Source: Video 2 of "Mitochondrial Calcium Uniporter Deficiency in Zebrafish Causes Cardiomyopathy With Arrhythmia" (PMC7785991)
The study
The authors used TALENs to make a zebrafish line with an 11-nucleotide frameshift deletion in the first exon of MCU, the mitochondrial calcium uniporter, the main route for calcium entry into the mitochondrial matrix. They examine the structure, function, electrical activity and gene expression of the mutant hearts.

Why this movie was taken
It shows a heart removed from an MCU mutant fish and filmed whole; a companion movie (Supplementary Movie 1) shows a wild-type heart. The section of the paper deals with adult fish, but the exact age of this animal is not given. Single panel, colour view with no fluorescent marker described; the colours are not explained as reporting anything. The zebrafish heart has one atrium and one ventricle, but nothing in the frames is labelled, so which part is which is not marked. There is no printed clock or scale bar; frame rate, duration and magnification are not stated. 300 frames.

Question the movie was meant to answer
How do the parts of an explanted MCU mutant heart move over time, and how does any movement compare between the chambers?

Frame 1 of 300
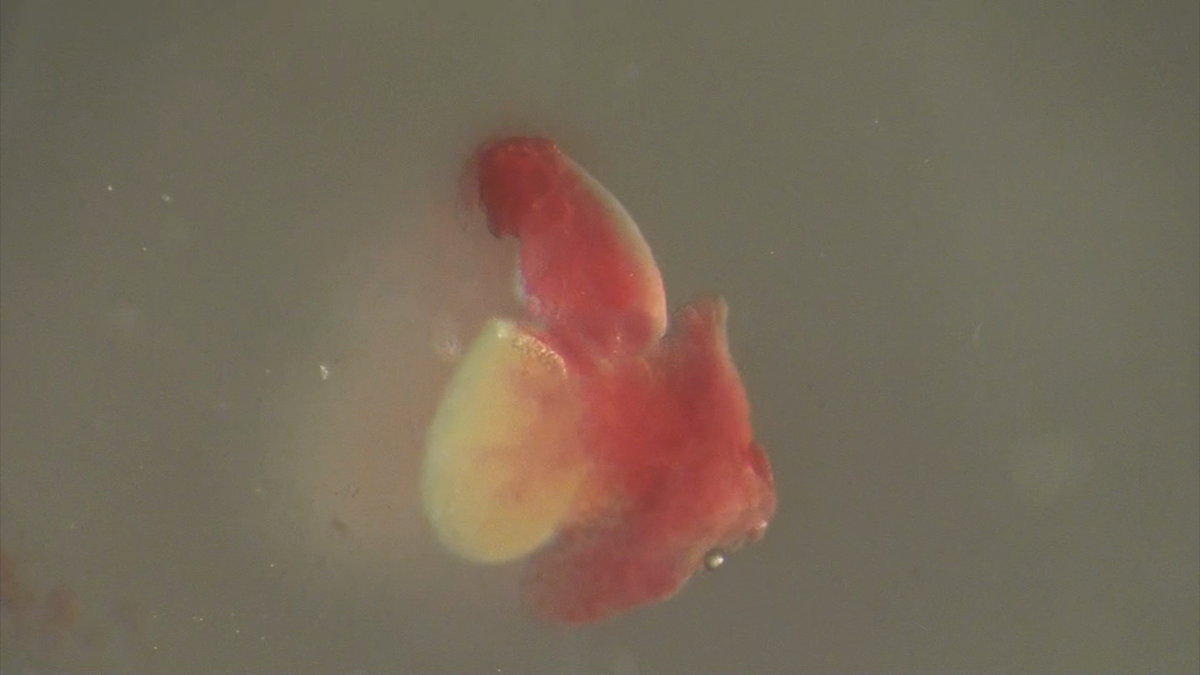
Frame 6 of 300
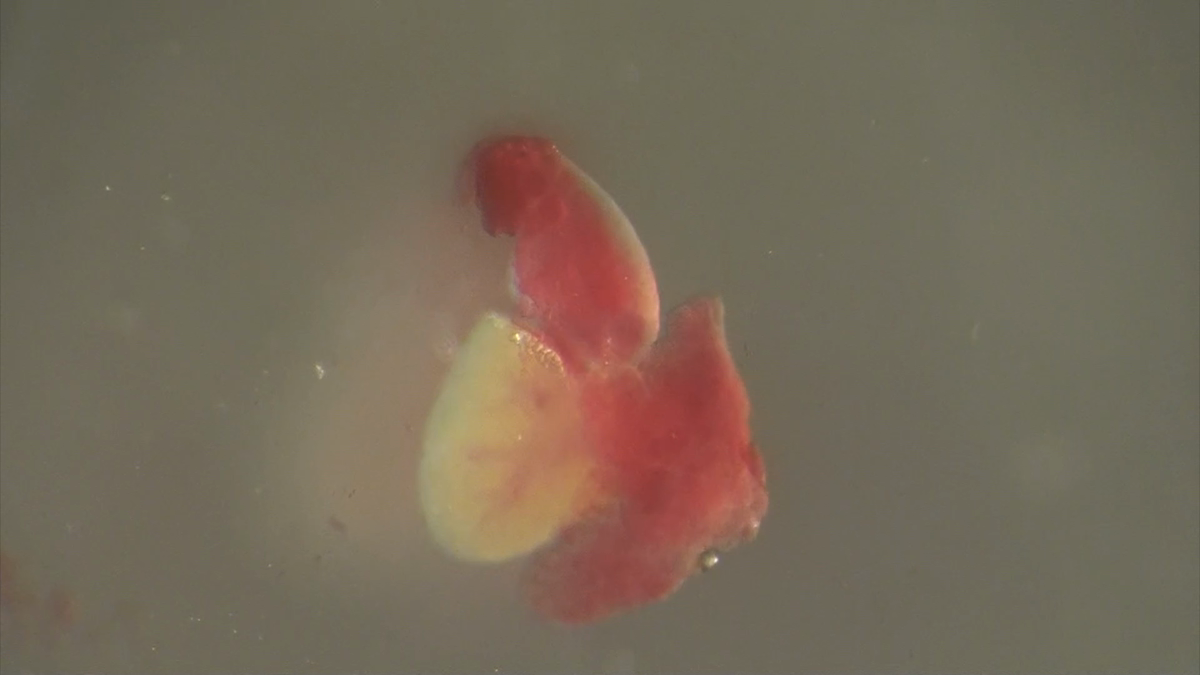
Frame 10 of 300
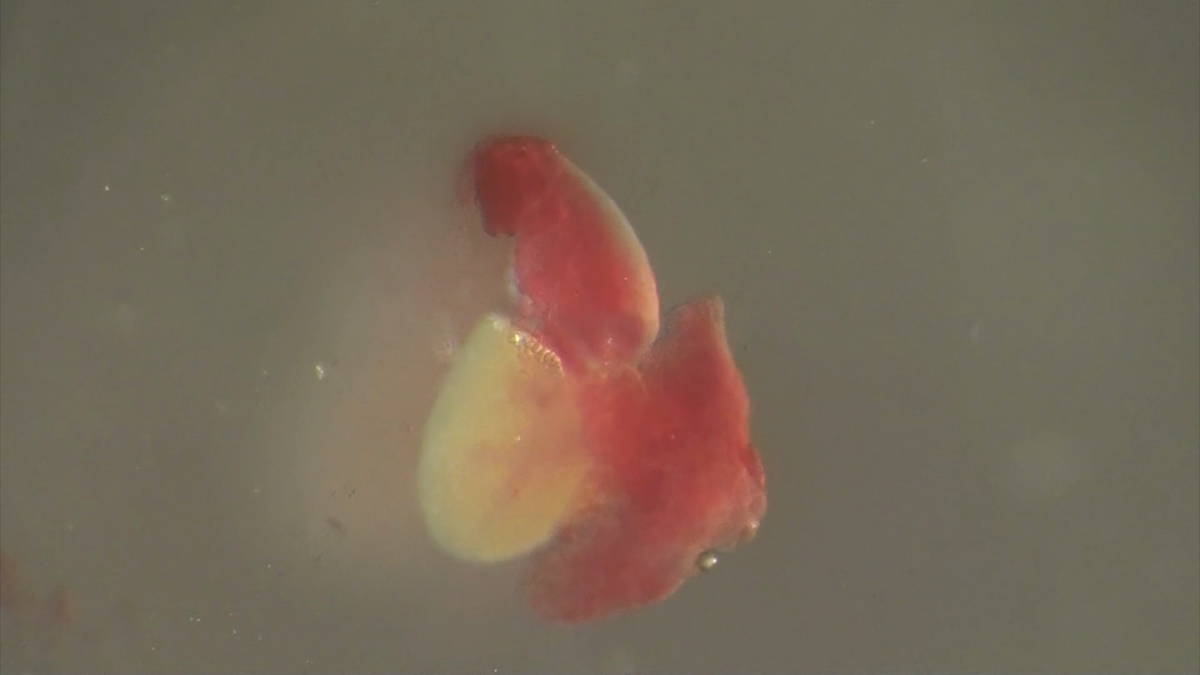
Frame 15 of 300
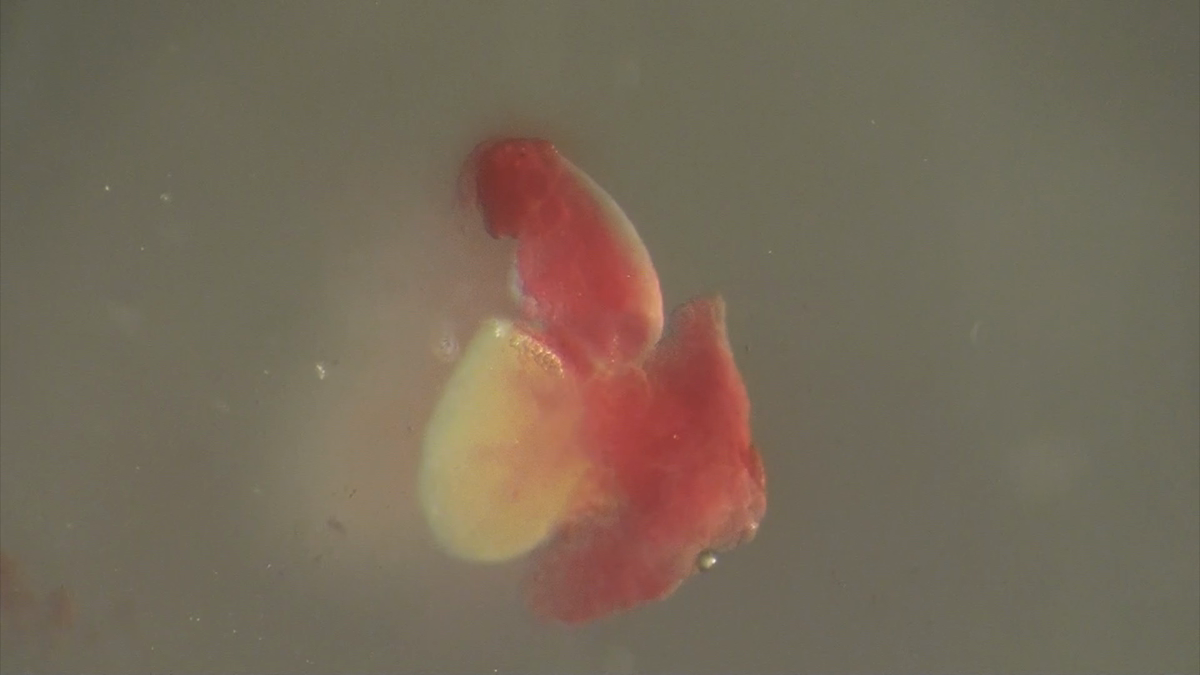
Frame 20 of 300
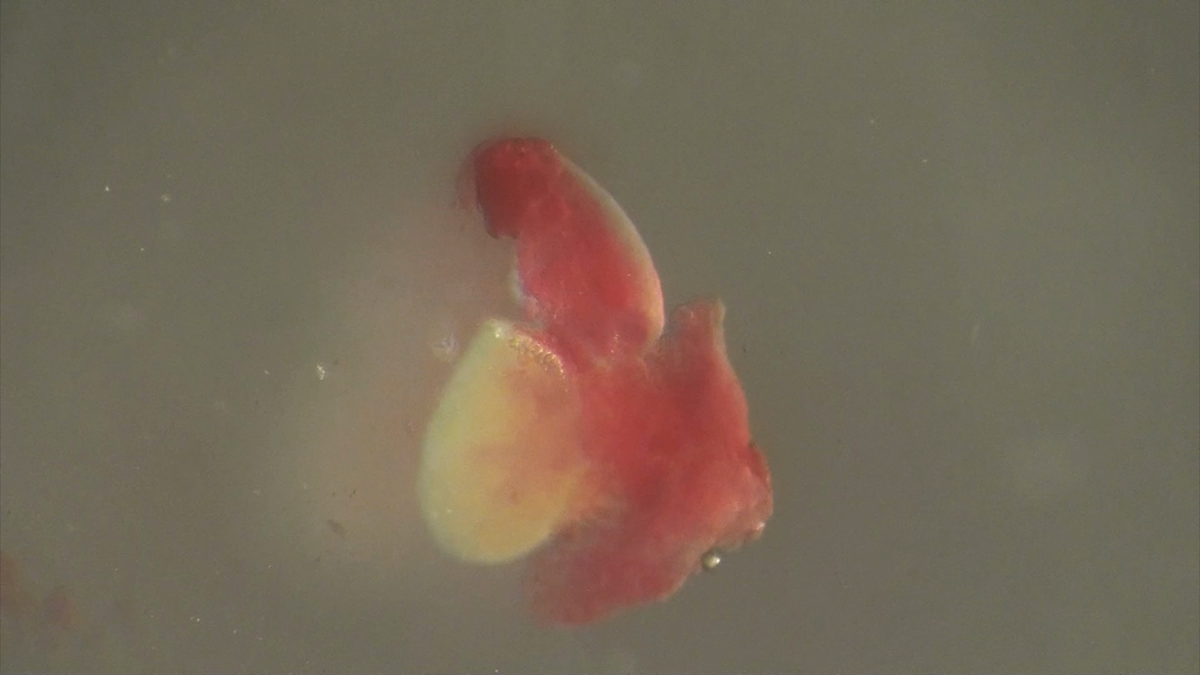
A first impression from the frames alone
The atrium beats every cycle but the ventricle shows no inward stroke of its own. Seen: in all of about 16 cycles the presumed atrium changes shape abruptly, then the presumed ventricle blushes, swells by roughly 3% in projected area and goes back to its resting outline, never visibly below it. By the notes, the wild-type companion ventricle does move inward past rest. Inference: the mutant ventricle is mechanically silent or very weak and is passively inflated by the atrium. The fault could lie in atrioventricular conduction, ventricular excitability, excitation-contraction coupling or the dissection. A 1:1 movement rhythm could hide this if beats were scored by eye or by pixel change.

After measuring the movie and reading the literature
Mutant fish ventricle bulges without a clear squeeze
In the one filmed heart from a fish lacking the mitochondrial calcium uniporter, the ventricle wall bulged outward after each of 14 measured atrial beats and returned to rest without a clear inward squeeze, whereas in the one filmed normal heart it squeezed well past rest in 6 of 6 beats.

What cannot be tested comes first: there is one mutant heart, one view, and no electrical, calcium or flow record. Nothing here shows why the ventricle fails, or that other MCU mutants behave the same.

A healthy fish ventricle takes a small outward nudge when the atrium contracts, then squeezes inward and fills the bulbus. The filmed wild-type heart does so in 6/6 analysed beats: free wall out 1.4-2.3 px, then in 3.0-3.9 px, with the bulbus reddening each time.

In the mutant heart the filling is there and the squeeze is not evident. In 14/14 beats the atrium contracts, the ventricle blushes, and its free wall moves out 2.3-3.0 px (area about 4-5%). It returns to rest; the wall average goes at most 0.29 px inside, and in 11/14 beats stays within two resting standard deviations. The method recovers an injected 0.5 px inward shift. The first reader's observation stands for the wall as a whole.

Three measurements go against a wholly silent ventricle. The lower-right apex moves 0.3-0.4 px inside rest late in 14/14 beats, though four of six wall lines do so in 0/14. The wall returns 1.9-3.7 frames after the central blush has half faded, 14/14. The bulbus widens about 1% in 14/14, so I withdraw the claim that it does not fill at all. Its reddening is far smaller than in wild type (at most 0.65 against about 4 units), but it is already packed with blood, and the width measure failed as a control because the wild-type line narrows. Each sign also has a passive reading: tilt, slow recoil, atrial pressure passing through. Passive inflation and a weak, ineffective twitch are about equally likely.

The core is already in the source paper, which says of this movie that the atria contract weakly and ventricular contraction is difficult to observe, shows what appears to be the same heart with 'limited ventricular blood flow', and offers thin muscle, damaged myofibrils, small R waves and slow conduction. Noncontractile ventricles are known in zebrafish embryo mutants such as silent ventricle. What is left as new is a measurement in one heart: the visible movement is outward. A beat count or pixel-change score on such a movie could mistake atrial work for ventricular beating (inference). Voltage and calcium mapping with pacing in several mutant and sibling explants would decide it; the perfused-ventricle method would measure output.

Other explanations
1. Weak active twitch with little output, about 45% against passive inflation 45%. For: late apical inward motion 14/14, lag 14/14, bulbus widening 14/14, QRS clear in 9/14 mutants in the paper. Against: whole free wall has no inward stroke; each sign has a passive reading. Test needed: calcium/voltage mapping; cannot be run.
2. Failed AV conduction or ventricular excitability as main cause, about 15%. For: PR +50%, long QRS, Class II ECGs 5/14. Against: Class I mutants have clear P waves and QRS complexes; no ECG of this heart.
3. Explant effect (packed bulbus, hypoxia, damage, preload), about 25% as major contributor. For: n = 1, blood-packed bulbus. Against: the paper treats it as typical, with matching histology. Test needed: more mutant and sibling explants; not available.
4. Rigid or out-of-plane motion hiding a stroke, about 10%. Against: walls on several sides move outward together; wild-type stroke and an injected 0.5 px shift are recovered. Single view cannot exclude motion in depth.
5. Pale part is the bulbus, about 3%. Against: Fig. 2C and wild-type layout.
(Causes 2 and 3 can coexist with 1, so these do not sum to 100%.)

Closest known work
Nearest: PMC7785991 (source paper, opened): same heart; already says the atrium beats weakly and ventricular contraction is hard to see. Left as new: the per-beat measurement and the outward direction of the visible movement.
PMC2430899 (opened): zebrafish embryo mutants with noncontractile ventricles, including silent ventricle, where calcium activation does not cross the ventricle. Same kind of phenotype; differs in age, genes and having electrical data.
PMC6177000 (opened): pump-function method for explanted adult zebrafish ventricles; in the passages read no MCU mutant, and the atrium is largely removed.
PMC8072640 and PMC5959901: openings only, not opened; other cardiomyopathy models.

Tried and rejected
TV-L1 flow gave no output; local flow area is biased by blush; colour-threshold areas unstable; single-line threshold traces noisy, replaced by profile correlation. One script failed on a library argument and was rerun.
Withdrawn: 'bulbus does not inflate', since it widens about 1% in 14/14 beats. Withdrawn: the 5-6 frame lag as main evidence (motion-confounded), replaced by the 2.6-frame lag. Rejected: basal pallor above rest as proof of contraction; pale part as bulbus; bulbus width as a control (wild type narrows). Frame rate unknown, so beat rates were not compared.

